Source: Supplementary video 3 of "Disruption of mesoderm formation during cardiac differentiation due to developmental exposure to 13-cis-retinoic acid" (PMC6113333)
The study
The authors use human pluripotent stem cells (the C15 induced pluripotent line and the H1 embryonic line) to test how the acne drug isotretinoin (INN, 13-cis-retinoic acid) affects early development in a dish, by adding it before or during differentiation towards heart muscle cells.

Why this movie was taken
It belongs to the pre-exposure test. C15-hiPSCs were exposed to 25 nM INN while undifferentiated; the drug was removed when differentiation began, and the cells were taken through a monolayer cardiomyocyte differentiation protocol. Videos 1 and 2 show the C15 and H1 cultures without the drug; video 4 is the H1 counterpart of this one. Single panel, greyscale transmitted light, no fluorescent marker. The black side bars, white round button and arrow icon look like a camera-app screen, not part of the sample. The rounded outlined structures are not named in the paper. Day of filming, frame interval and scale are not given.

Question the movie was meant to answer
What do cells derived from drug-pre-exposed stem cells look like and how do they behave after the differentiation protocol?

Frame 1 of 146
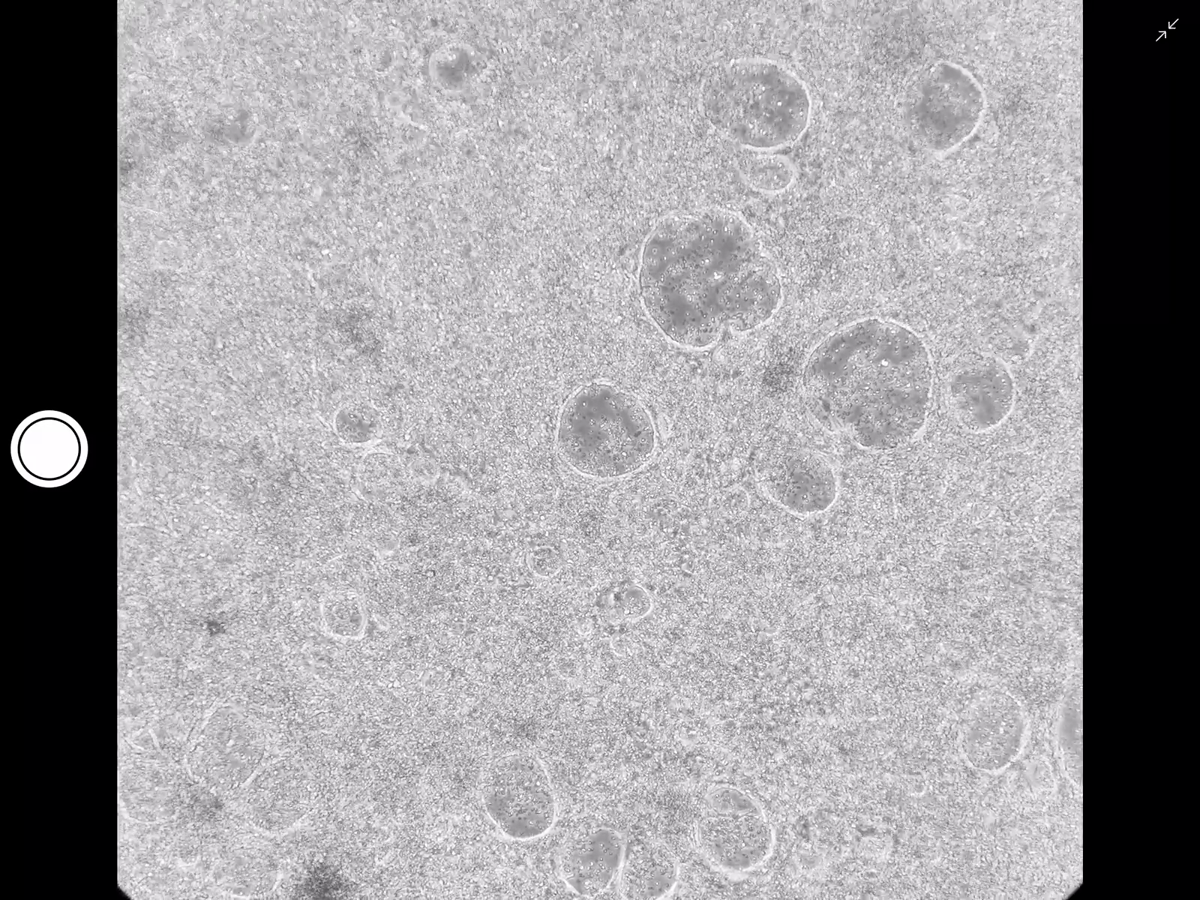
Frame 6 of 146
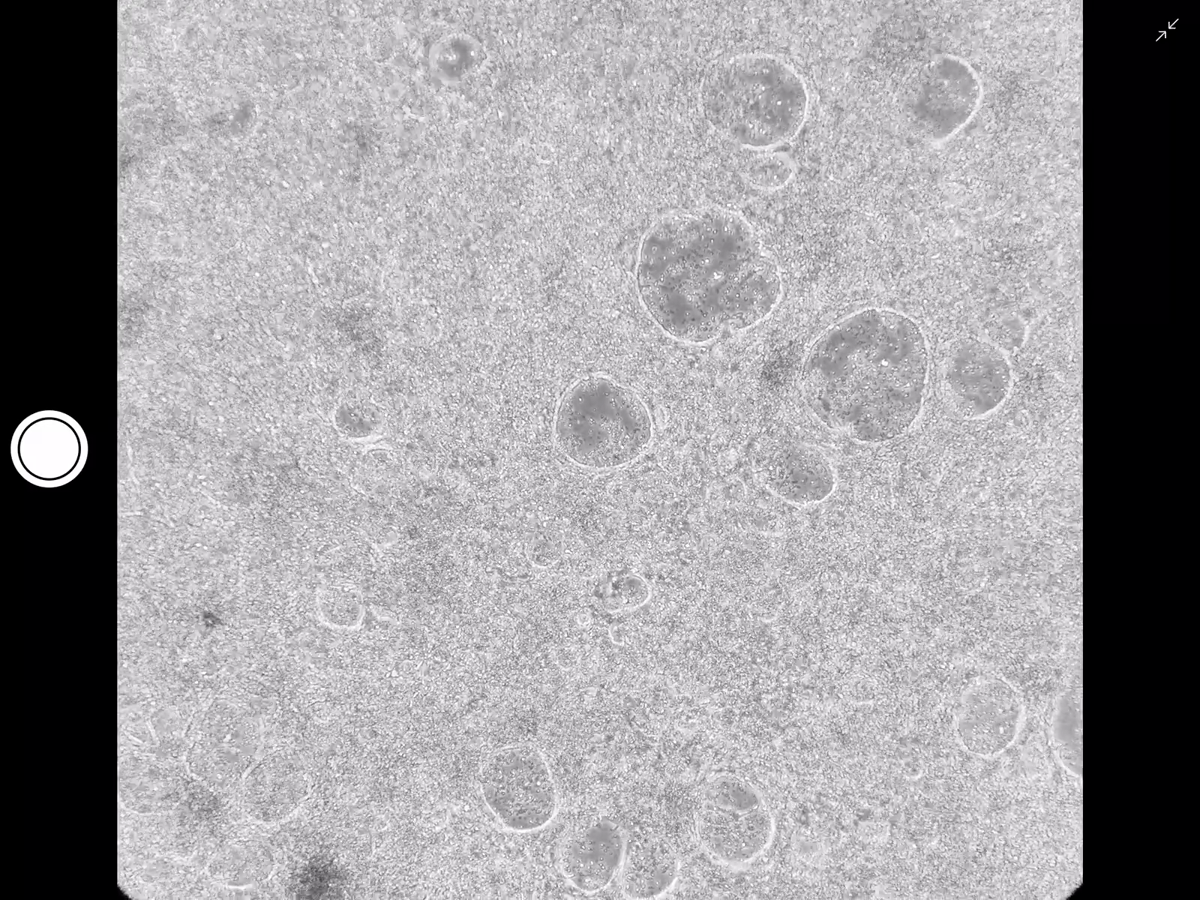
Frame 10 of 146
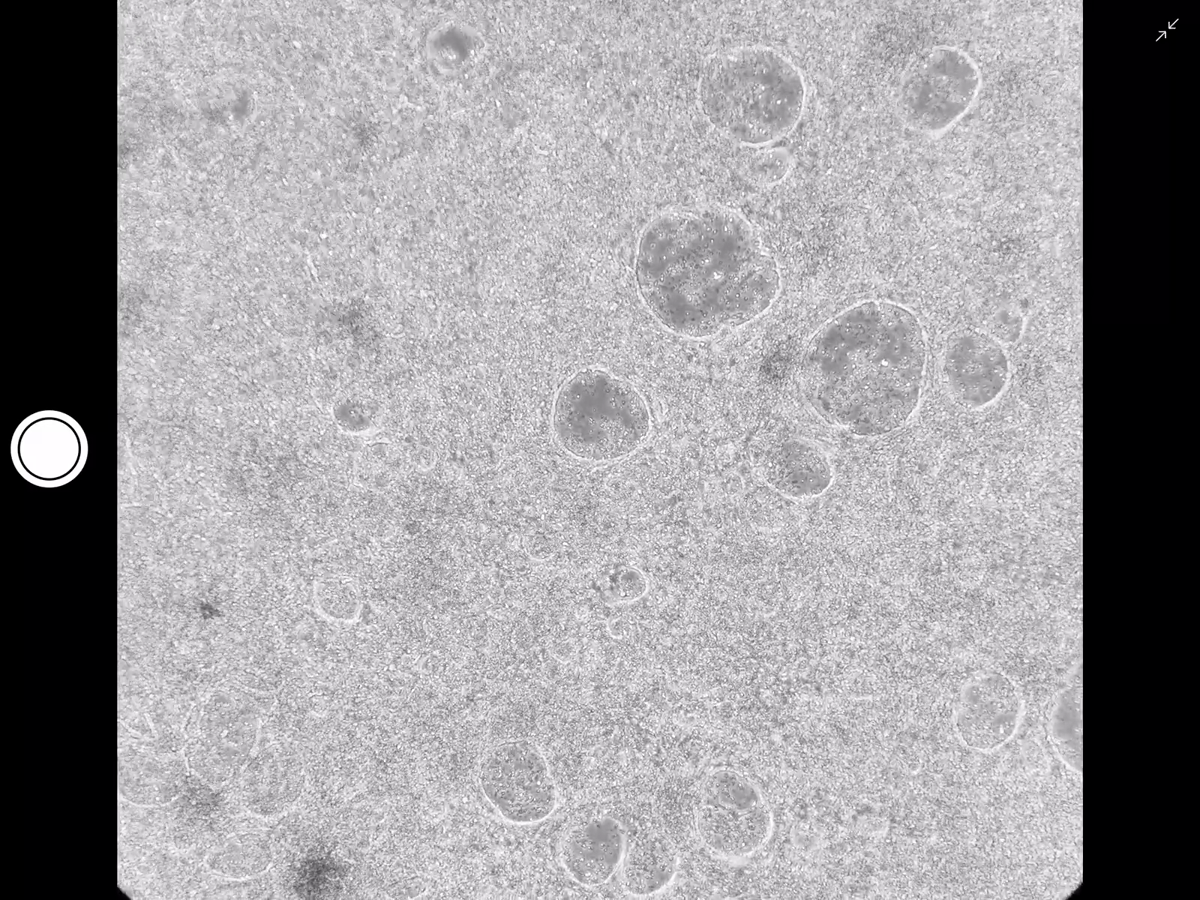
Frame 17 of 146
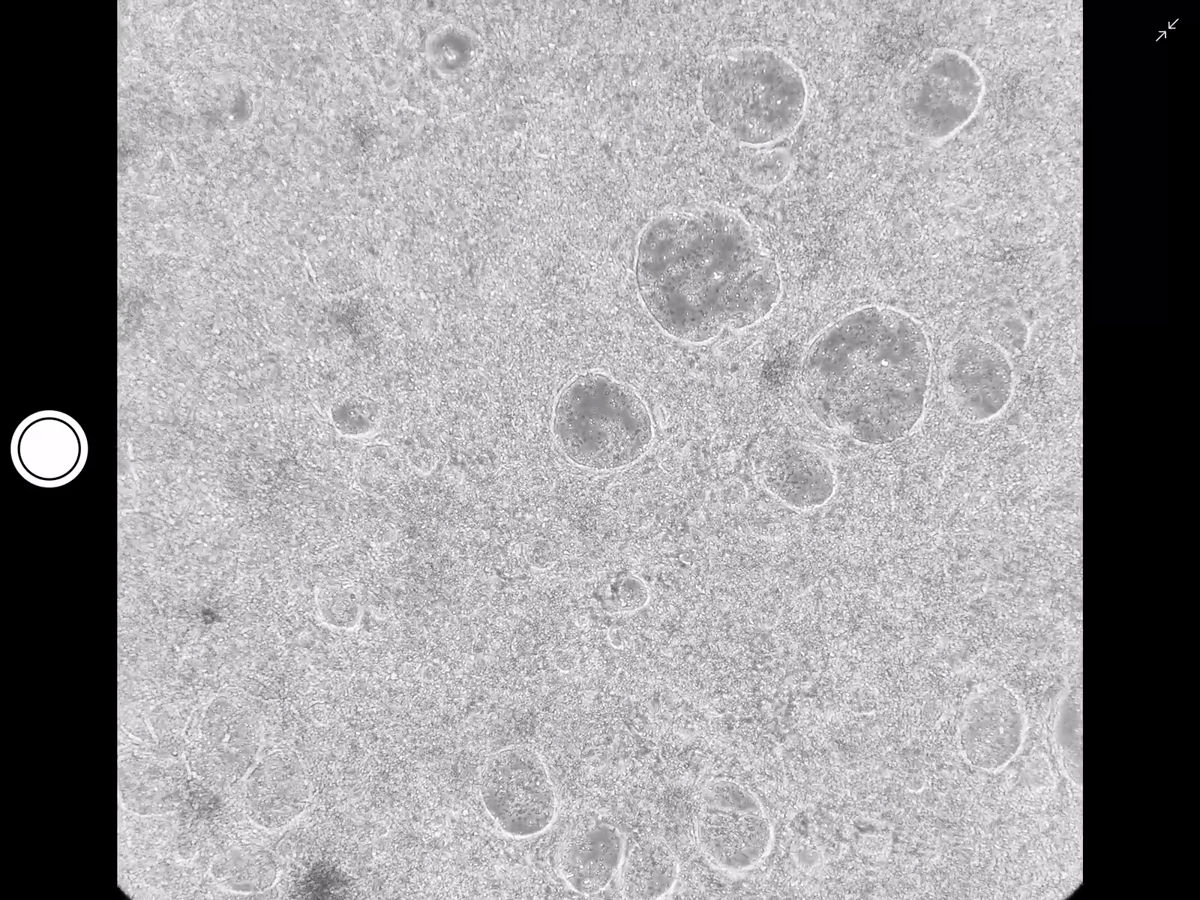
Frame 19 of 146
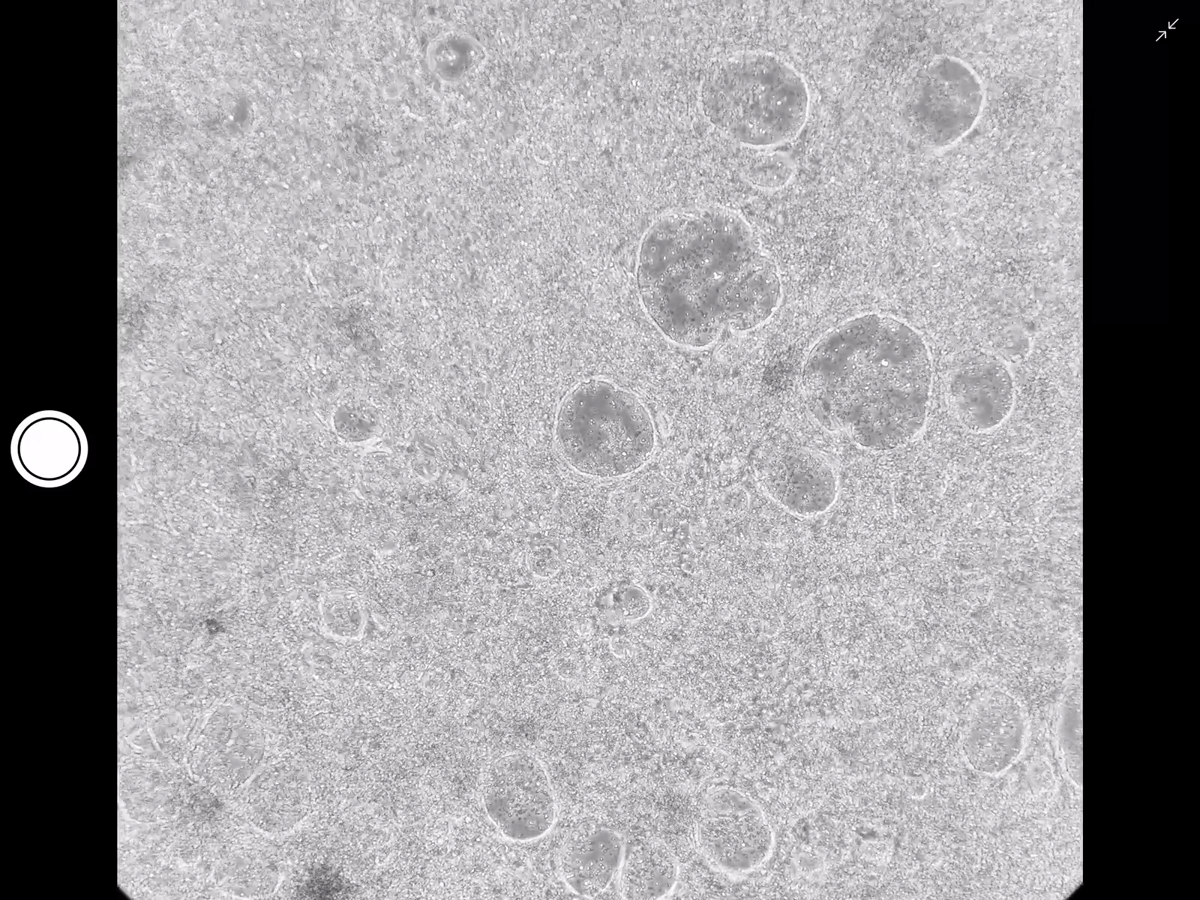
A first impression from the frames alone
Notches that open and close once per beat, as if single points of the rim were pinned to the dish. Seen: the lobed compartment's far wall has a sharp inward notch whenever the sheet is carried outward (frames 1, 19, 42, 83, 104, 140, 141). The wall is almost smooth at the returned position (frames 9, 30, 54, 71, 132). The notch tip seems to move less than the rim on either side of it. The large round compartment's near wall shows a small dent most clearly in the opposite phase (frames 9, 30, 96, 132). Inference: a few focal adhesions or matrix strands may pin the rim while the rest slides, so each wall dents only when pulled away from its anchor. This would make the holes readouts of sparse attachment, which the notes do not explain. The alternative is a stiff fold or cell cleft in the rim that opens under stretch and moves with the tissue.

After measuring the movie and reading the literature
One hole's edge is pinned while heart-cells beat
In a beating sheet of lab-grown heart cells, one spot on the edge of one hole stays almost still while the edge on either side moves in and out, so a notch opens every beat; a second dent blamed on the same cause simply travels with the tissue, and what holds the first spot was not tested.

What holds the rim is untested: there is no adhesion stain, no cutting and no height information. The supported claim is narrow. One of the two reported notches, in 1 of 10 outlined compartments, has a tip that stays still.

The outlines behave as openings or clear pockets in a beating sheet. Granules inside hardly move, while most of the sheet slides roughly 10-25 pixels per 20-frame beat.

On the lower wall of the lobed opening a notch deepens to about 14 pixels when the sheet is carried outward and shrinks to about 4 when it returns, in seven of seven beats. Tracked in six beats on raw frames, the tip moved 1.4±0.3 pixels and rim about 20-30 pixels away moved 9.8-12.7. Kymographs and phase averages show the contour bending to this still point. Displacement then rises gradually into the sheet, from about 1 to 10 pixels over 36, as a held point would give. A fold carried with the tissue would not.

Several results limit this. The same tracker gave false still points on another hole's faint wall. A second, granule-independent edge test failed to resolve the tip. And the upper rim of the lobed opening, with its two upper neighbours, is broadly still at 1-4 pixels, so the sheet is held over wide zones as well as at the notch. I put local holding at about 70%; adhesion, strand, cell remnant and debris cannot be separated.

The second dent fails the test. On the round opening's upper wall it travels 16.6 pixels, like the rim beside it at 16-21, and its opening is too small to measure. The same opening has a partly restrained lower-left corner (5.9 against 9.4-13.5 pixels), but that opens in the same phase as the lobed notch. The general rule that each wall dents when pulled from an anchor is not supported.

One of three other movies shows a comparable hinge: in the pre-exposed H1 culture a thin wall moves about 2 pixels and wall above and below about 20-31. The untreated H1 movie has a still patch without a notch, and the untreated C15 movie few holes. Nothing can be said about the drug.

Figures 1-4 and the text passages and legends read do not address this. The nearest opened paper, PMC9299844, already proposes that uneven attachment shapes motion in such monolayers. What remains new is small: a fixed and a travelling dent told apart in neighbouring holes.

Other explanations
(1) Fold or cleft travelling with the tissue: counted against for the lobed notch (1.4 against 10-13 px, 6 of 6 beats); best reading of the top dent, about 85% there.
(2) Strain gradient or edge of a broad restrained zone rather than a point anchor: the lobed, top and small upper compartments share a band moving 1-4 px. Against: both flanks of the notch move 10-13 px, so the notch is separate from that band along the rim. About 15%.
(3) Tracker or optical artefact from fixed texture: seen elsewhere. Against: the contour itself bends to the tip and the ramp is gradual. About 10%.
(4) Debris snag instead of adhesion: not separable; included in 'something fixed'.
(5) Drug effect: untestable, one field per condition; untreated movie 2 also has near-still tissue.

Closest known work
PMC9299844, opened in passages, nearest. Same: uneven attachment of human iPSC-cardiomyocyte monolayers to rigid dishes is proposed to shape local motion, tested by detaching sheets. Differs: grid-square contraction traces; no hole rims or still rim points in the passages read. Left as new: a fixed and a travelling dent told apart by tracking in neighbouring holes.
PMC4309897, opened in passages: forces at edges of keratinocyte sheets over non-adherent gaps. Same: suspended sheet held by attached tissue. Differs: slow closure, no beating.
PMC7511828: keyword search only, no match.
PMC6895104: abstract only, displacement and strain in beating cardiomyocyte tissue.

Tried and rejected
Whole-box phase correlation locked on granules; used only as drift check. Outline tip range rejected for slips. Low-pass edge test inconclusive at the tip. The census rule (under 30% of the hole's median) flagged 4 of 10 compartments, but gave 3-4 px broad stretches in the lobed and top holes, and false or unsafe points on the faint left walls of the right small and top right holes; it also ranks by each hole's median, so it is not a clean notch counter. Dense flow too smooth for points. In movie 4, the bottom-wall track stuck on fixed texture. One mechanism for both dents rejected.

